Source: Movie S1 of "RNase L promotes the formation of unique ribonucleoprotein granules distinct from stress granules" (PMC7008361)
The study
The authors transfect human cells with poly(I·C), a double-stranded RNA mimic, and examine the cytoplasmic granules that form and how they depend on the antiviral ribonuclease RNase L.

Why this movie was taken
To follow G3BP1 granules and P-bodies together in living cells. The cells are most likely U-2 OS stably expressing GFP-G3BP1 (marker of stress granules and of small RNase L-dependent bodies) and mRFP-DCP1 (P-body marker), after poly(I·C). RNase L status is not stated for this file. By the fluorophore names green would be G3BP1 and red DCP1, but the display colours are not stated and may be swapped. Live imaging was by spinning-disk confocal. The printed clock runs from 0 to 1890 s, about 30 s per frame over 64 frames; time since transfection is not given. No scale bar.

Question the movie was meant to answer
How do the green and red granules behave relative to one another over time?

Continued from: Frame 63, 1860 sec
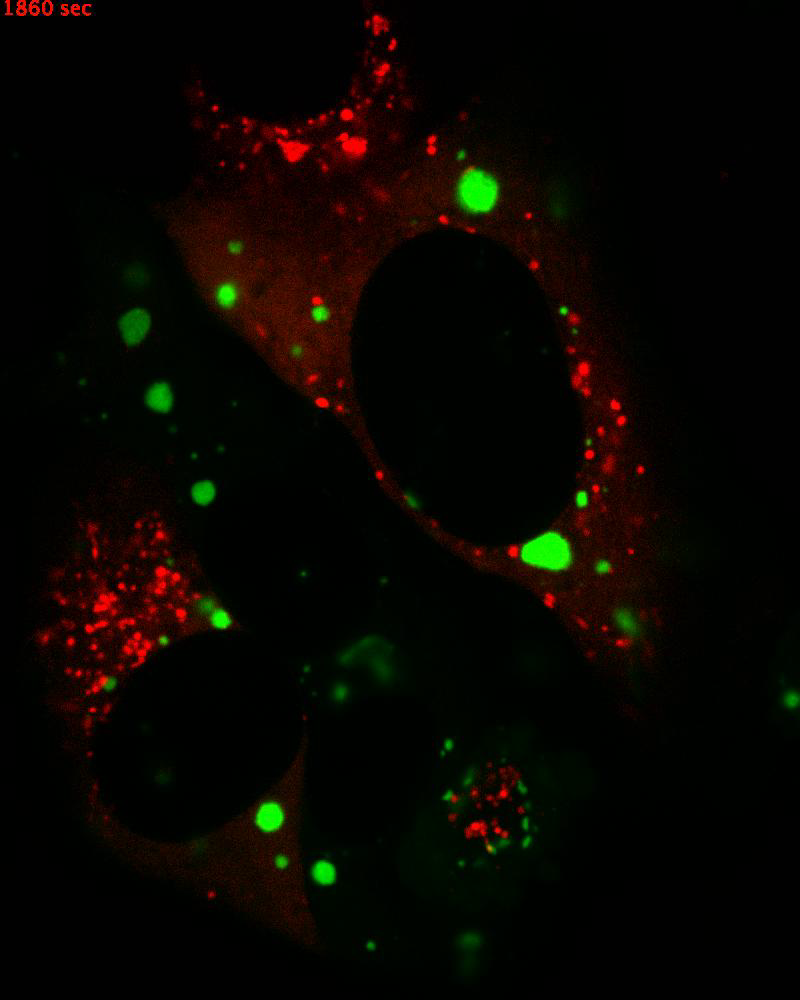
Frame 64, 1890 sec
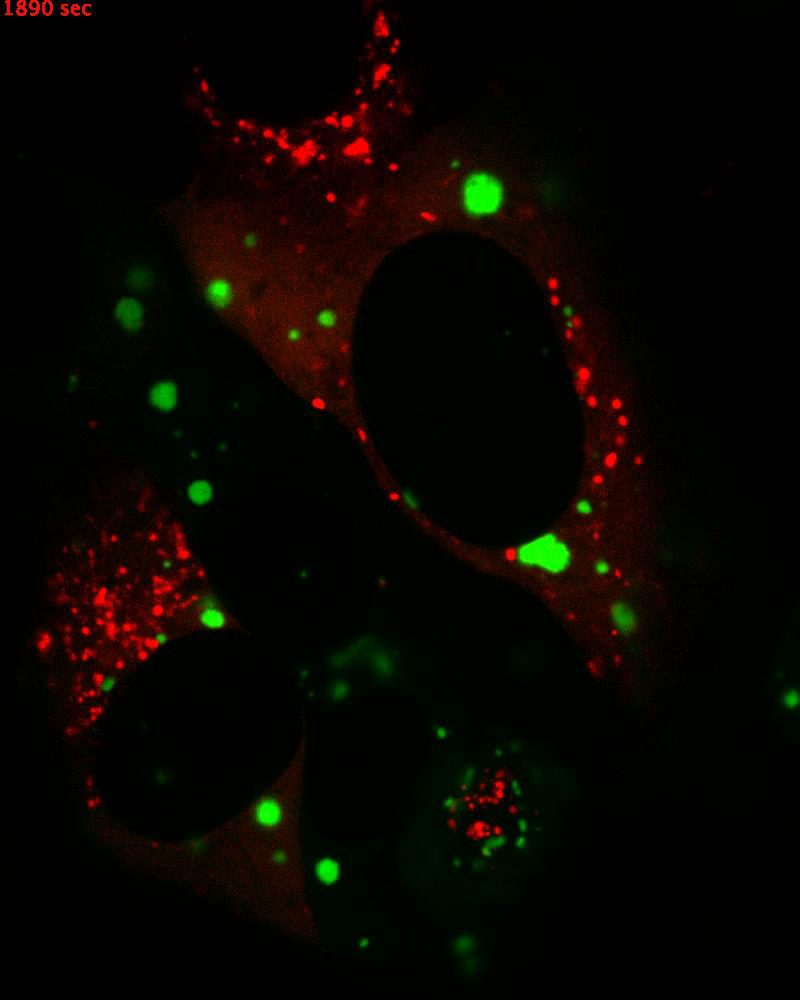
The two granule types end the movie as they began, docking and separating without mixing. Left of the central nucleus, a P-body sitting on a medium stress granule at 1860 s is gone 30 s later, and the stress granule remains intact. Another P-body still sits at the tapered end of the large stress granule below the nucleus, where one has been present for four minutes, so contact lifetimes vary, probably with local adhesion and confinement. Some P-bodies appear as short streaks, perhaps moving during exposure along cytoskeletal tracks.

The stress granule above the nucleus is nearly round, though its edge has blurred and focus may contribute, and its satellite is still separate. The upper neighbour's angular P-body clump loosens into a ragged group, again favouring reversible adhesion. The dim, curved body beside the lower-left cell now looks like a strand and a spot, through fragmentation or tilting out of focus. The smooth outline below the nucleus was temporary, since that stress granule is now notched and lobed, by remodelling, a new attachment or rotation. RNase L is probably inactive in these cells, judging from the large G3BP1 granules, but nothing in the file confirms it.

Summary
Both granule types are cytoplasmic RNA-protein condensates. In other work, poly(I·C) halts translation through PKR, so G3BP1 and stalled mRNA form stress granules; where RNase L acts, mRNA is destroyed and only small, spherical G3BP1 bodies form (PMC11234502). The large, irregular bodies here are therefore probably G3BP1 stress granules and the small ones DCP1 P-bodies, in cells with little RNase L activity. The response is already under way at 0 s. Stress granules behave like viscous liquids, merging with their own kind and relaxing over minutes. A waisted doublet at 480 s is a single rounded profile by 630 s. Two medium stress granules left of the central nucleus touch by 1470 s, share an outline at 1620 s and end round. The one above that nucleus rounds by 270 s and 1170 s but elongates in between, so cytoplasmic forces or rotation also shape it. Contact alone does not ensure fusion. P-bodies are more mobile. They gather into ragged clumps, as in the upper neighbour, then loosen, which suggests reversible adhesion with some coalescence. Transport along microtubules is probable but not shown.

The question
The two types stay distinct. They touch, sit side by side and separate, and I saw no lasting mixing or heterotypic fusion. The upper stress granule also contains only about half the P-body marker's diffuse signal in nearby cytoplasm, so it probably excludes that protein. Most contacts last a minute or less, but a P-body sits at the tapered end of the stress granule below the nucleus from 1650 to 1890 s. Markers overlap at 630 s, at 930 s and from 1230 to 1290 s, and part again each time. In other work P-bodies often dock with stress granules (PMC12803230).

The movie therefore answers the question partly. Separation is clear, but one optical section every 30 s cannot tell docking from stacking in depth. Marker identity and RNase L status are inferred, not stated, and the movie alone cannot show what RNase L does.

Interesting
1. The lobed cell at lower right has bulges that change over time, probably membrane blebs. Its P-bodies, few at 0 s, build into a central cluster ringed by stress granules, clear by 1620 s. This could be cell rounding, perhaps early death, or a rising cell top. Confidence in the pattern is high, in its cause low. Test with z-stacks, a caspase reporter and a microtubule label.

2. Both markers form a close pair inside the lower-left nuclear outline at 0 s, with a fainter focus persisting later. A cytoplasmic invagination seems likelier than nuclear granules. Confidence is low to moderate. Test with a nuclear-envelope marker and z-stacks.

3. The central cell's outer edge draws in, and its cytoplasm right of the nucleus covers about half its starting area by 1890 s. P-bodies counted there fall from 30 to 19 after allowing for bleaching, but their density does not, so retraction or focus drift explains the loss better than dissolution. Confidence is moderate. Test with z-stacks and a membrane label.

